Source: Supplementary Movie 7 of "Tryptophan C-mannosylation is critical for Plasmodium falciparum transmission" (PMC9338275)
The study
The authors delete DPY19, an enzyme thought to attach mannose to tryptophan in certain parasite proteins, and compare mutant and parental (NF54) parasites through the blood and mosquito stages. Part of the work films gametogenesis live, after mature gametocytes inside human red blood cells are activated.

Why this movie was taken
It is one of the live recordings of female gametocytes (macrogametocytes), here in the parental NF54 line without the deletion. Purified stage V gametocytes were put into ookinete medium to activate them and imaged at once at 23 °C by lattice light-sheet microscopy, at a stated rate of one volume per second. After a title card, two 3D renderings appear side by side: left, membranes (Di-4-ANEPPDHQ, cyan/blue); right, tubulin (SPY650-tubulin, orange). A small clock is printed between them, reading about 0:24:41 in the last frame. The scale is not readable; the last frame has no label marking which cell is followed.

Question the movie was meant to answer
What happens to the female gametocyte and its host red blood cell over time after activation?

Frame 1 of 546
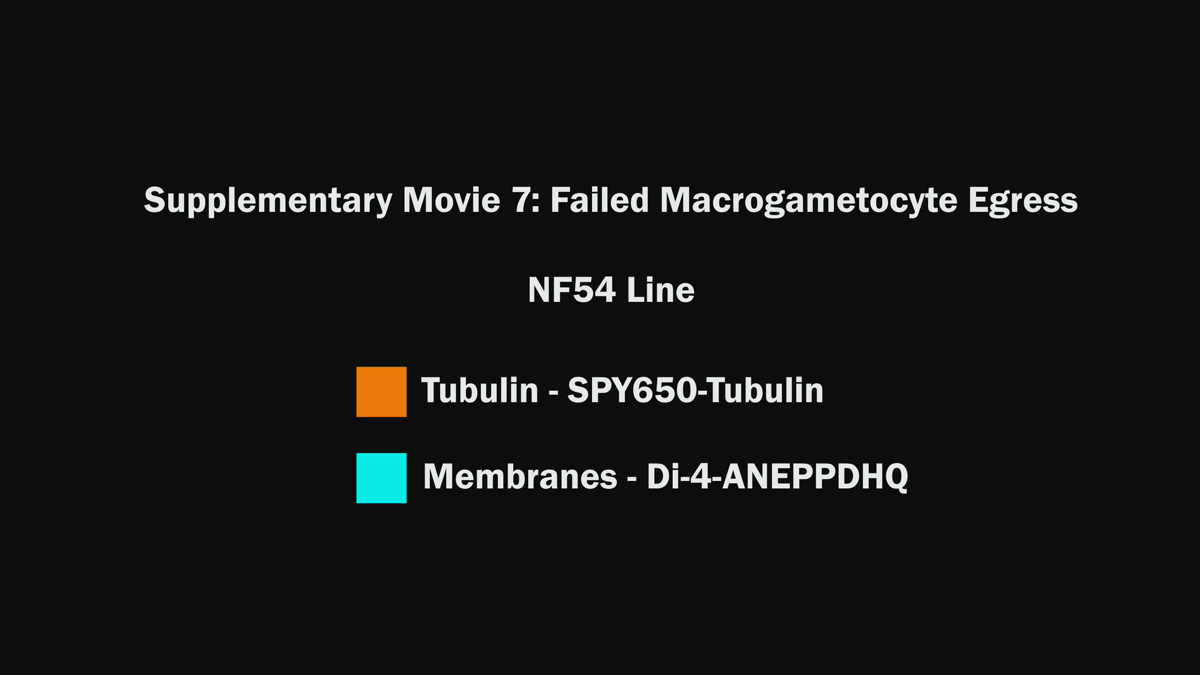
The system is a mature female gametocyte of *P. falciparum* nested in two enclosures: its parasitophorous vacuole membrane and, outside that, the host red cell membrane. Other work shows that its crescent shape is held by an inner membrane complex and a corset of subpellicular microtubules. In the mosquito gut, cooling, xanthurenic acid and a rise in pH trigger cGMP and calcium signalling. The female then rounds up as the corset comes apart and discharges osmiophilic bodies and other egress vesicles. The vacuole membrane breaks first; the red cell membrane is then permeabilised, partly by the perforin PPLP2, and opens to free a fertilizable macrogamete. Unlike the male, she builds no axonemes.

Di-4-ANEPPDHQ will report the host and parasite membranes, and SPY650-tubulin the microtubule corset, so rounding can be separated from host cell rupture.

No cell is visible yet, so the gametocyte's state cannot be judged. The card only announces a "failed" egress in NF54. Because this line still has DPY19, such a failure cannot be blamed on losing the enzyme. The question is which step stalls: activation and rounding, vacuole rupture, or opening and shedding of the red cell membrane.

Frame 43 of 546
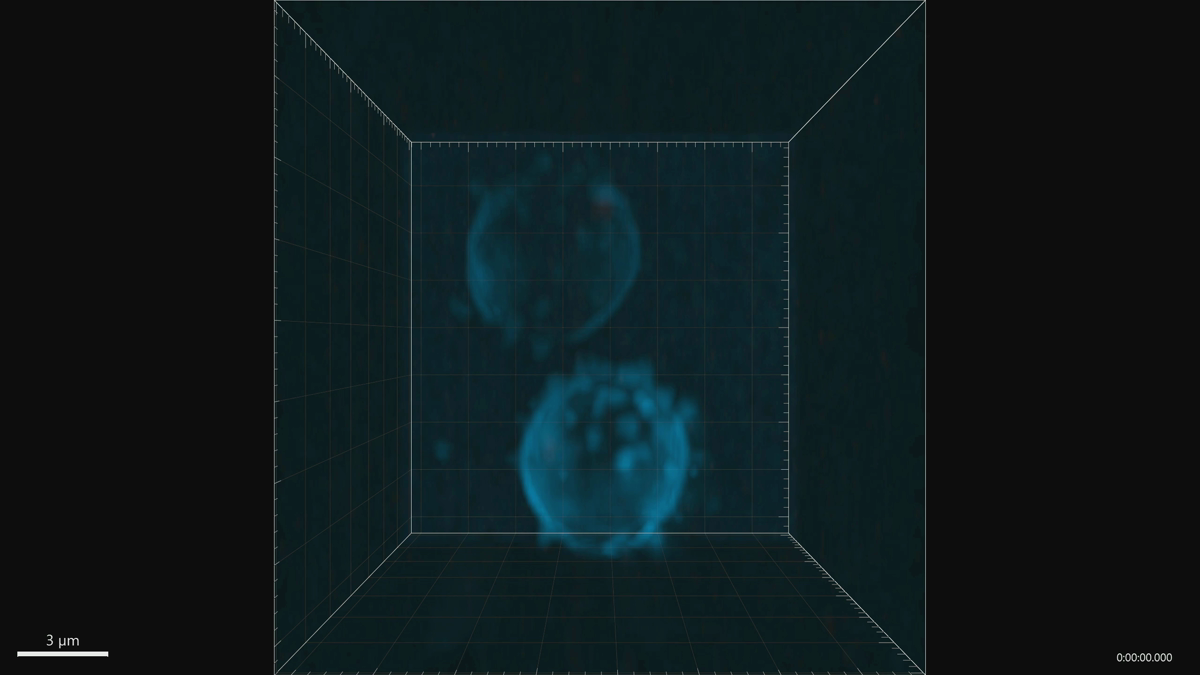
No gametocyte can be identified at the clock's zero. Two round cells, about 5.5-6 µm across, are present, and neither shows a microtubule cortex or the crescent of a stage V gametocyte. They are most likely uninfected human red cells, because Di-4-ANEPPDHQ outlines both while SPY650-tubulin marks neither beyond stray specks. A female that had already rounded up could have a similar outline, so the missing tubulin, not the shape, is the main reason to think neither cell is her.

The membrane dye gives one cell a thin, nearly smooth rim with gaps. The other carries small, regularly spaced knobs and brighter spots over its face, as expected of an echinocyte, a red cell crenated by stress; host membrane blebs or clustered vesicles are less likely. The gaps in the smoother rim could reflect uneven resolution rather than pores.

This sets a reference for how strongly a simple red cell membrane stains. Nothing can yet be said about activation or egress, because the female is not in the imaged volume.

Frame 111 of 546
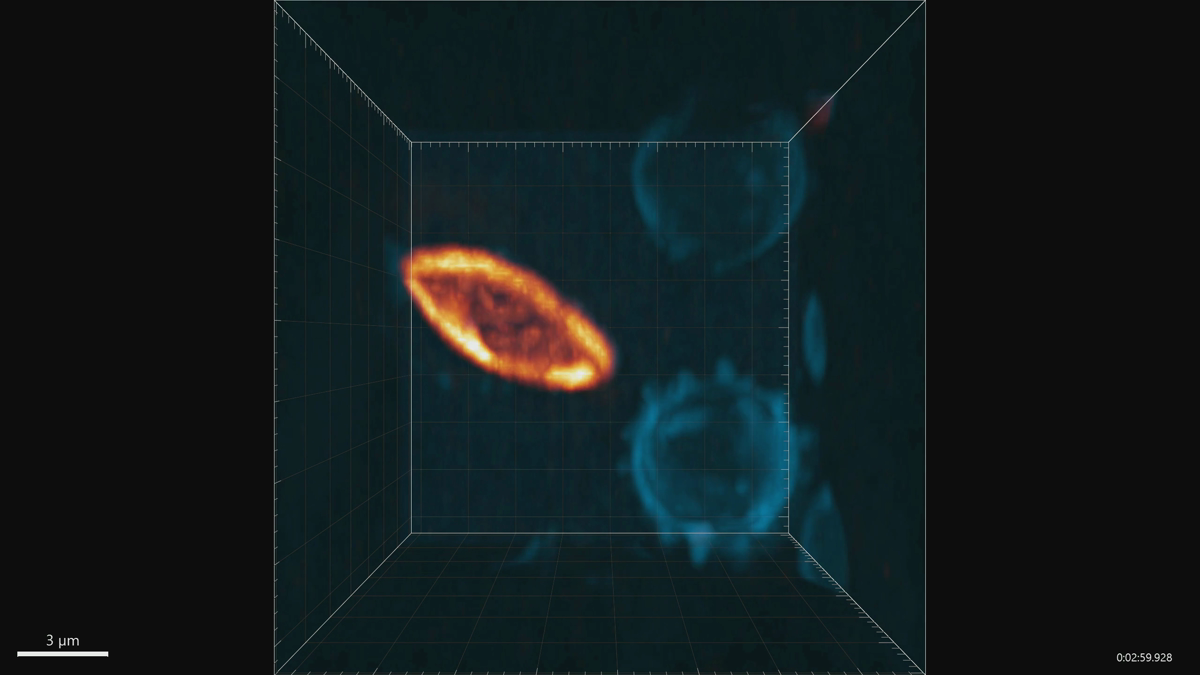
The female has now come into view, still elongated and wrapped in microtubules, so rounding is at most just beginning at 3:00 on the clock. The labelled macrogametocyte is a spindle about 8.4 µm long and 3.3 µm wide at 2:12, with blunt-tapered ends. SPY650-tubulin is concentrated along her periphery, as expected of a subpellicular corset that is still largely assembled, and the weaker interior signal shows no axoneme-like bundles.

She first appears as faint tubulin at about 1:24 and is plain by 1:36-1:48, most likely carried in passively, since the neighbouring cells shift too. Between 2:12 and 3:00 she turns and shortens to about 7.7 µm while her width barely changes. Tilt could explain that, so I would not call it rounding yet.

The two round cells beside her still carry no tubulin ring, which fits uninfected red cells, the spiky one an echinocyte. Her own host membrane is barely distinguishable beside the strong tubulin signal, so vacuole or host rupture cannot be judged.

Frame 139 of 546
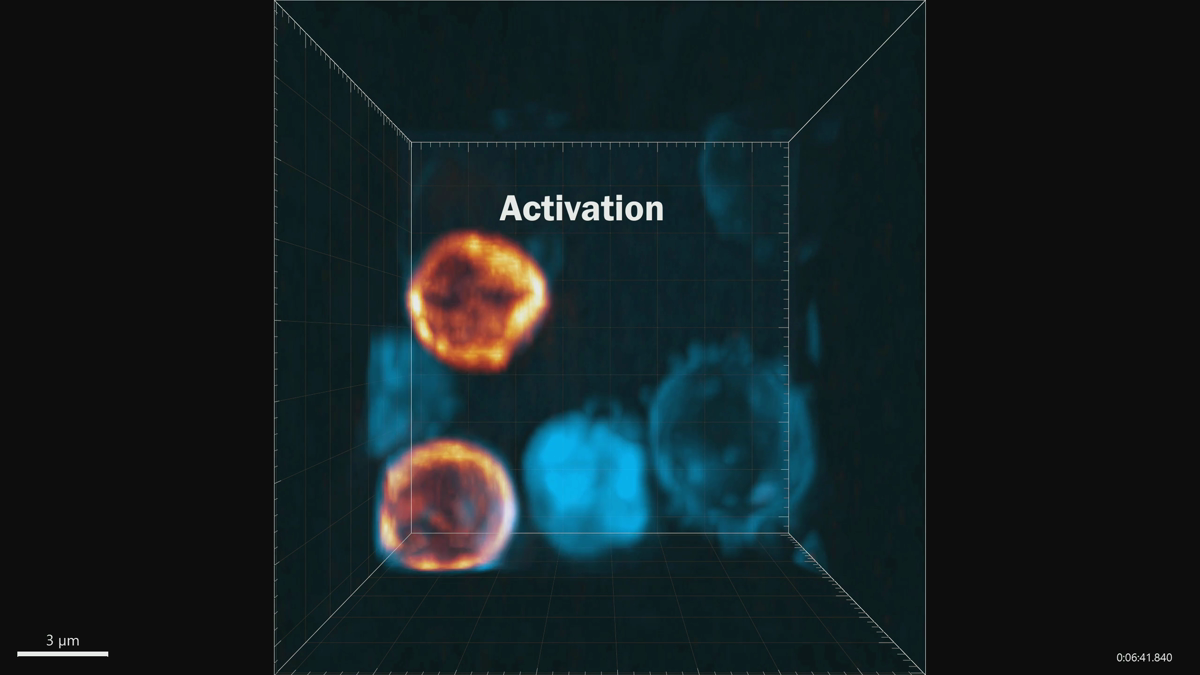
The female has activated and rounded up, converting from a spindle into a near-sphere about 4.5 µm across. She is about 7 by 3.5 µm at 3:30, 5.4 by 4.2 µm at 4:48 and nearly circular by about 5:24. Because she widens as she shortens, tilt alone cannot explain the change, so the slight shortening before 3:00 may have been its start.

Probably cGMP and calcium signalling has released the constraint of the inner membrane complex and microtubule corset. SPY650-tubulin nevertheless remains strong at her periphery, patchier along one side, so rounding precedes any wholesale loss of cortical tubulin. In fixed, unprobed cells, subpellicular microtubules are already degrading within minutes of activation (PMC8789139), so this taxane-based probe might be slowing disassembly.

Her envelope does not shrink with her: from about 4:30 a narrow Di-4-ANEPPDHQ-stained fold stands out from one end and soon lies beside her. It is probably surplus red cell membrane left slack as she shortens, and no rupture is seen. A second tubulin-positive cell drifts in and appears round once more of it is in view; its membrane-rich rim suggests another gametocyte still enclosed. A brightly stained, tubulin-negative cell arrives with it, perhaps a damaged red cell.

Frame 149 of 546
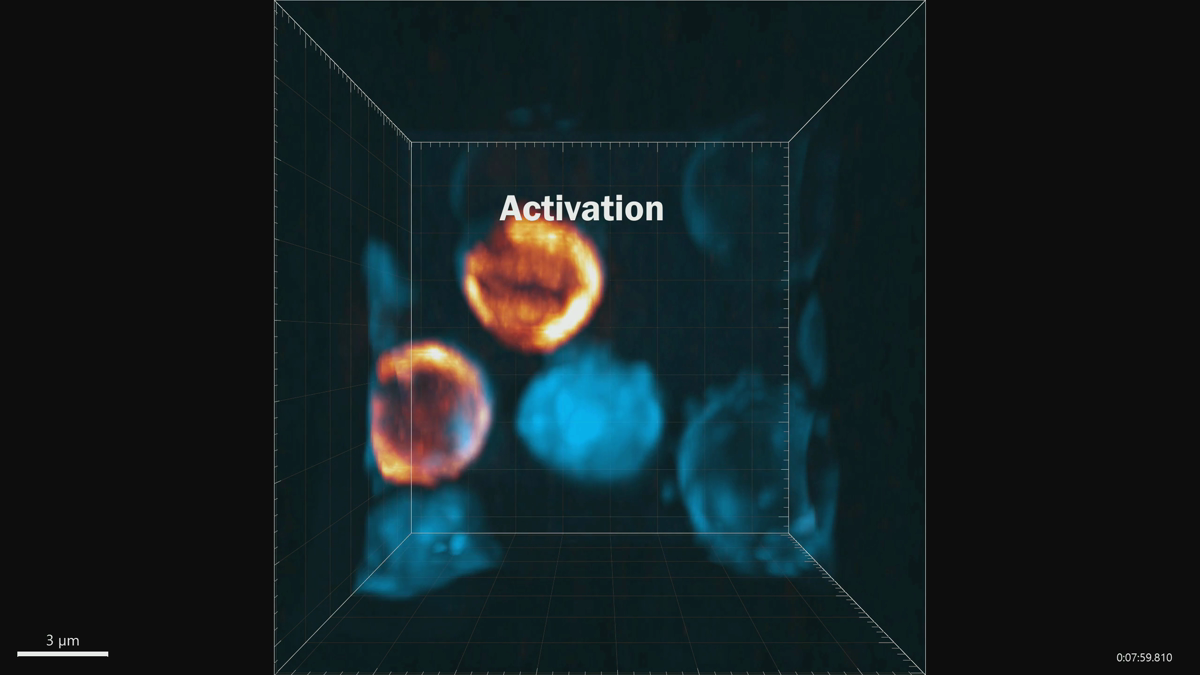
The female has finished most of her shape change and now holds as a sphere, with no visible egress step between 6:42 and 8:00. She stays about 4.5 µm across while the last blunt corners of her outline, still present at about 7:00, soften into a nearly smooth circle. This fits a cell whose cortex no longer holds it elongated.

SPY650-tubulin remains strong and patchy at her periphery, so more than two minutes after rounding the cortical tubulin has not cleared. Microtubules may have detached or rearranged without depolymerising, and the taxane-based probe could be stabilising them. A tubulin-poor band comes and goes as she turns; it is probably a gap between cortical patches or an excluded organelle, not a new structure.

Faint Di-4-ANEPPDHQ arcs still appear near her, but they cannot be assigned securely to her host membrane. The second gametocyte also stays round and keeps its membrane-rich rim; its open side is only where the imaged volume cuts it.

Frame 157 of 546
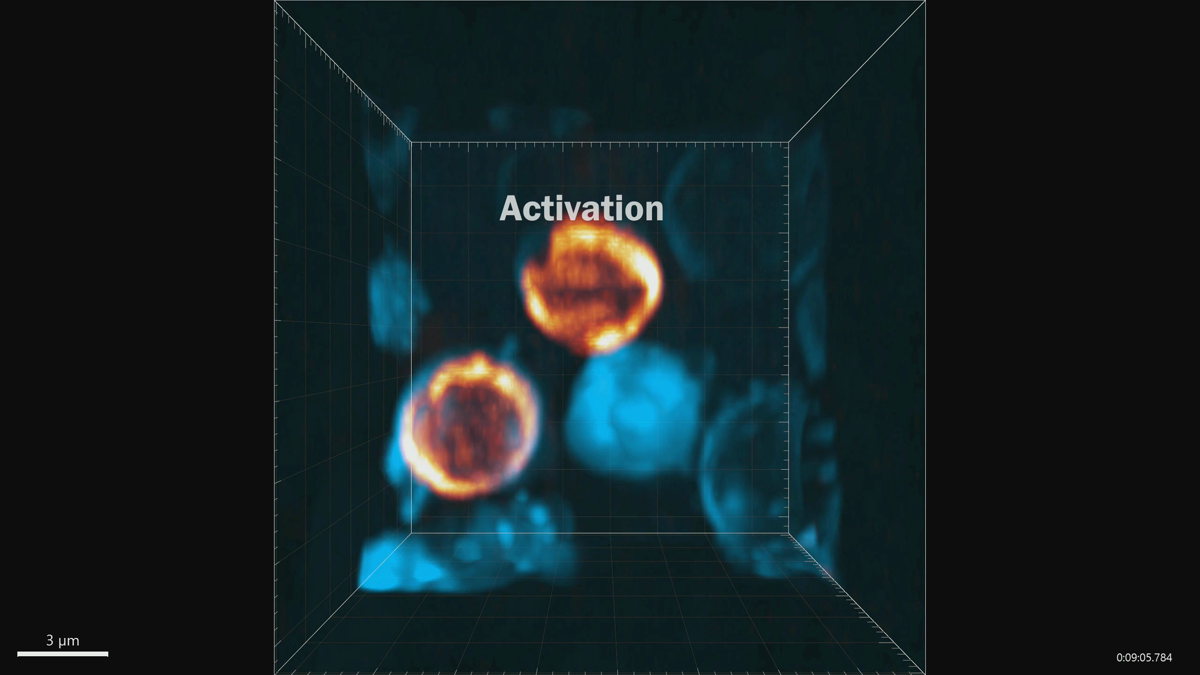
The female has stalled, or is pausing, as a rounded cell: from 8:00 to 9:05 she stays about 4.5 µm across and her host membrane shows no opening. SPY650-tubulin is still strong around most of her cortex, now about three and a half minutes after she became nearly round, so loss of the elongated shape still does not require bulk clearance of cortical microtubules.

Her tubulin-poor band persists throughout this interval and tilts as she turns, so it is probably a real gap between microtubule sheets or an excluded organelle. A notch in her cortical tubulin also looks deeper by about 9:00. Faint Di-4-ANEPPDHQ signal beside it could be host membrane spanning a slack pocket, but her rotation could also expose an existing gap, so I would not call it a pore.

The second gametocyte, drifting fully into view, proves to be a complete sphere of similar size. Its closely fitting, membrane-rich rim suggests it is still enclosed, although the vacuole and red cell membranes are not resolved.

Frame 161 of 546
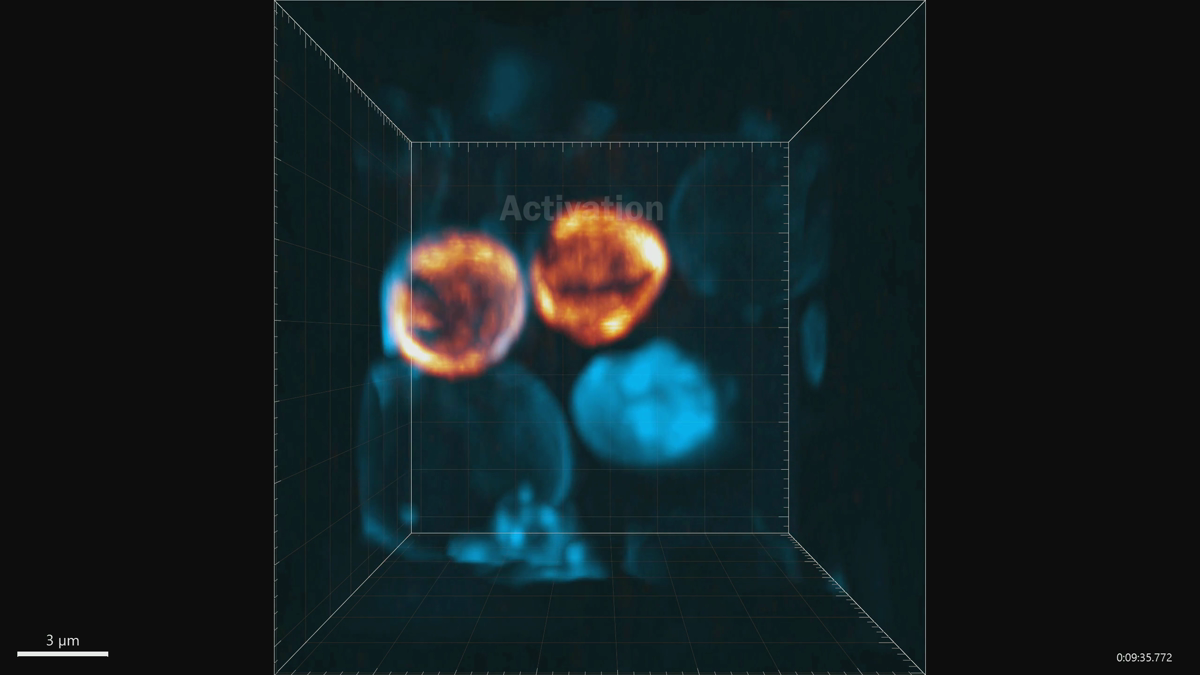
The female makes no visible progress toward egress between 9:05 and 9:35. She stays about 4.5 µm across with strong cortical SPY650-tubulin, and no Di-4-ANEPPDHQ-stained membrane is seen opening or peeling away from her. The notch in her cortical tubulin moves onto the face toward us as a slanted gap by 9:23, and her edge looks nearly continuous there by 9:35. It is therefore probably a gap between microtubule sheets carried round as she turns, which weakens the case for a deepening notch or pore. The slight corners in her outline come and go with this turning.

The second gametocyte drifts alongside her and shows its own tubulin-poor cleft. Similar gaps in both rounded cells suggest that the corset splits or rearranges into patches instead of dissolving, though an excluded organelle remains possible. Its Di-4-ANEPPDHQ rim persists, thicker on one side with small outer tags; these could be slack host membrane or adhering fragments, and do not show rupture.

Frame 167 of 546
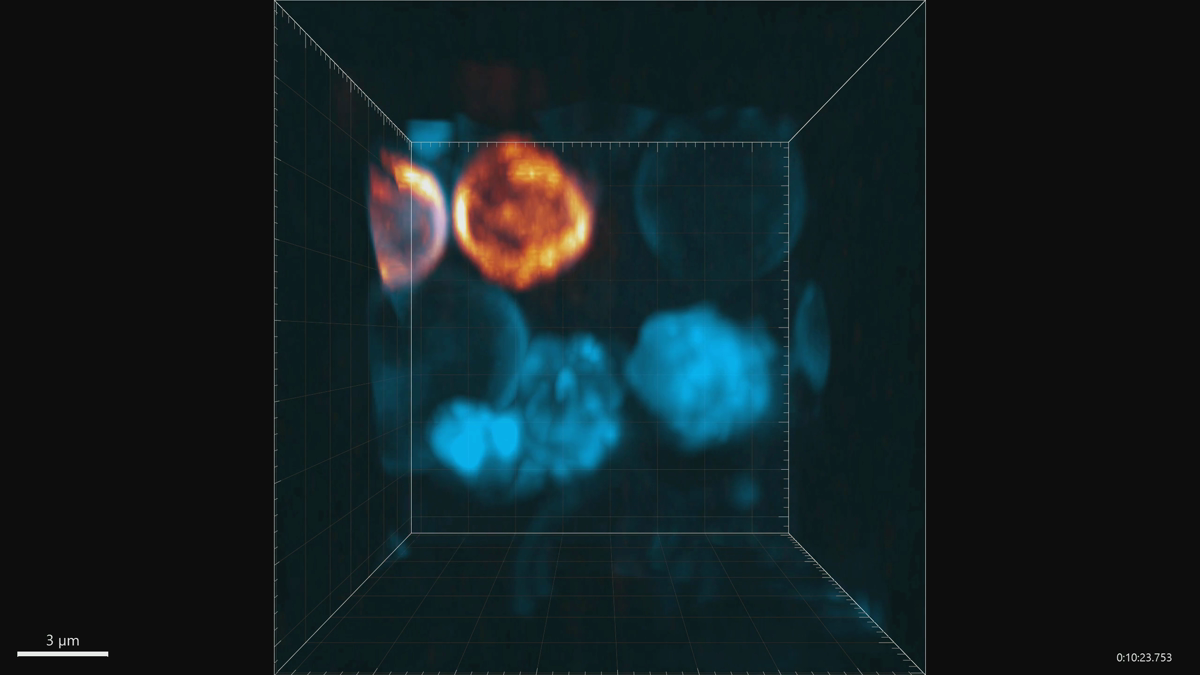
The female remains rounded and has not visibly egressed by 10:23, nearly five minutes after she became close to spherical. She drifts with her neighbours and stays about 4.5-5 µm across, with no Di-4-ANEPPDHQ-stained membrane opening or peeling from her. Her cortical SPY650-tubulin is still strong. The tubulin-poor band lies across her until about 10:11, then gives way by 10:17 to a smaller dark patch among mottled signal. She probably turned as the cells shifted together, so this is not evidence that the gap closed or that microtubules regrew.

The second gametocyte keeps its membrane rim where visible; its missing side has left the imaged volume.

The lumpy, tubulin-negative cells below her stain throughout, whereas the smooth red cells show only a thin rim. They could be crenated, damaged red cells, as I suggested, but dead parasites or other membrane-rich cells fit too. Nothing links them to her host membrane.

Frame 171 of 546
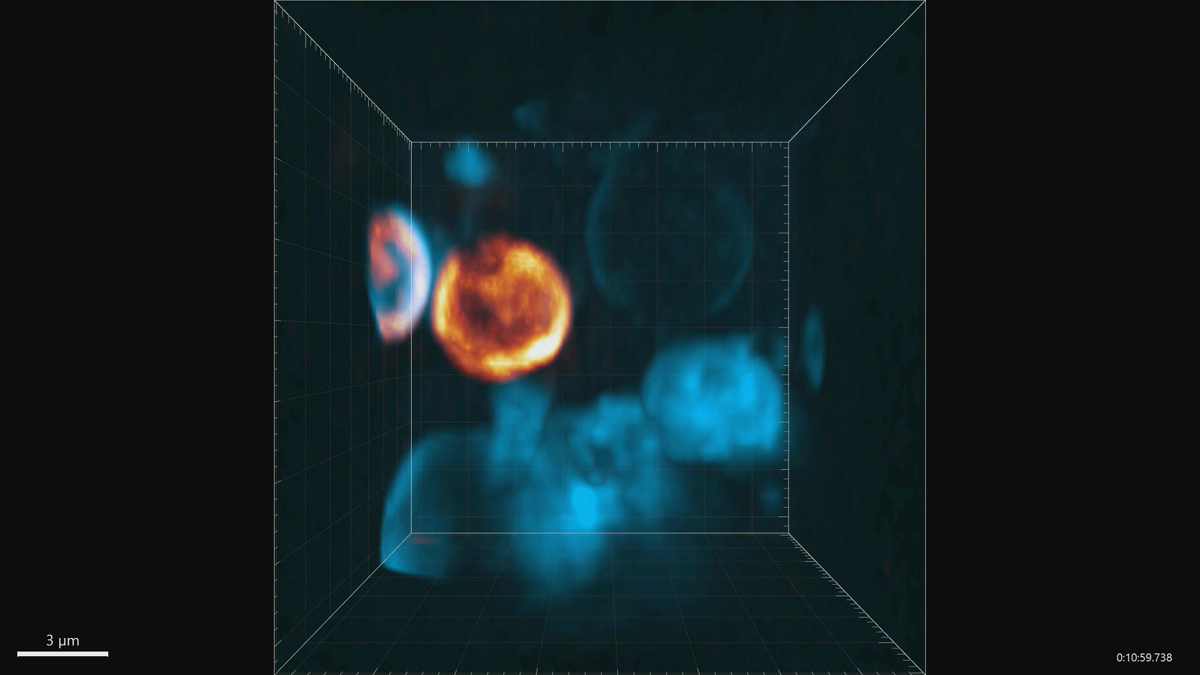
The female is still rounded and shows no progress toward egress by 10:59. She stays about 4.6 µm across with strong cortical SPY650-tubulin. Her tubulin-poor band and edge notch are both plain again by 10:41, and by 10:59 the notch lies on the upper part of the face toward us. Their return supports my reading that she had simply turned by 10:17. It also suggests a lasting break between cortical microtubule sheets, although an organelle excluding tubulin would look similar.

Below her, the lumpy, membrane-rich cells shift quickly, and a column of Di-4-ANEPPDHQ-stained material comes to lie against her underside. It is continuous with that cluster, so it is probably neighbouring membrane touching or overlapping her in projection, not her own red cell membrane peeling off. The rounded profiles within one of these cells suggest blebs or vesicles, as expected of a damaged cell.

Only a slice of the second gametocyte is in view. Membrane along its visible edge now looks thicker and brighter than the even rim it had at about 9:30, which could be host membrane gathering there. With most of the cell outside the volume, an opening can be neither seen nor excluded.

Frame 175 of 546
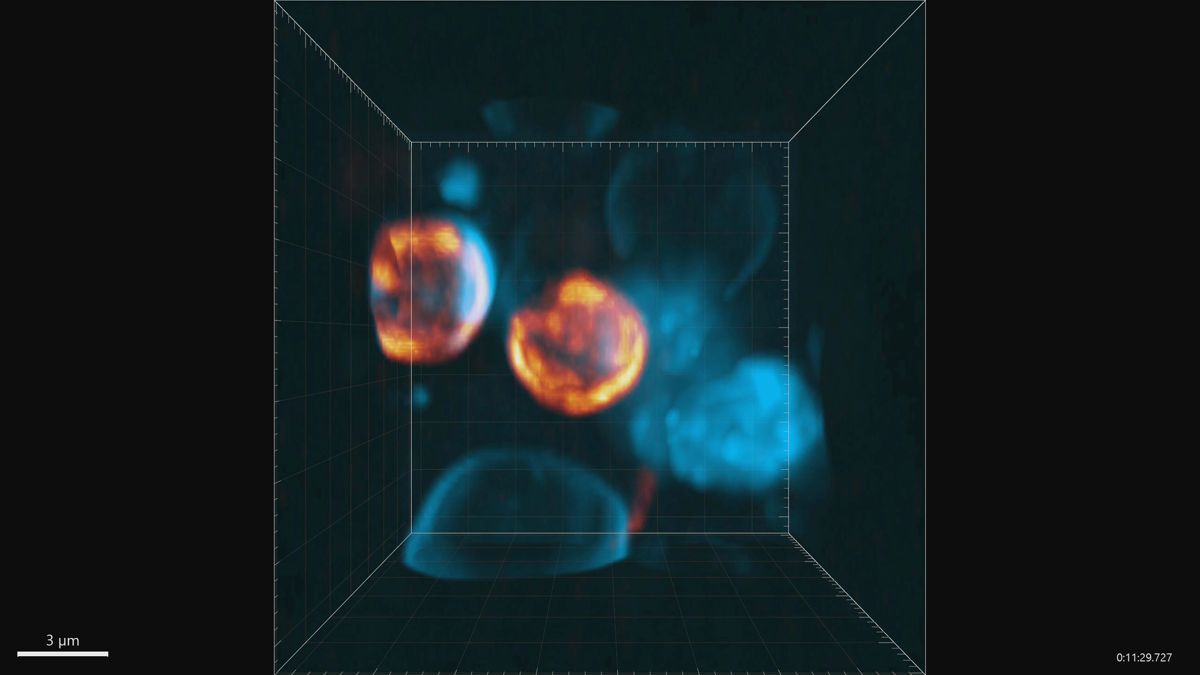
The female is still a rounded cell that has not visibly egressed by 11:29, but the second gametocyte beside her appears to be opening its host cell. Back in view, that parasite is still round, yet its Di-4-ANEPPDHQ signal, which ringed it completely until about 9:40, is now gathered into a thick crescent on the side facing her, with only thin, broken signal elsewhere. Its red cell membrane has probably opened and is drawing back, as other work describes for gametes leaving through a single opening (PMC4194377). Its cut edge means the opening itself is not resolved.

The labelled female stays about 4.6 µm across, and her SPY650-tubulin cortex remains strong. As she turns slightly, the notch comes to her edge as a step beside a tubulin-rich cap, with the dark band still present, so this still looks like one break between microtubule sheets. The membrane-rich column moves from beneath her to her other side without tugging or deforming her, so it belongs to a neighbour.

Small tubulin-positive fragments appear by the smooth red cell: a patch on one side at 11:23, then a thin rod about 2 µm long on the other by 11:29. They could be glimpses of a swimming male gamete, but drifting microtubule debris is possible.

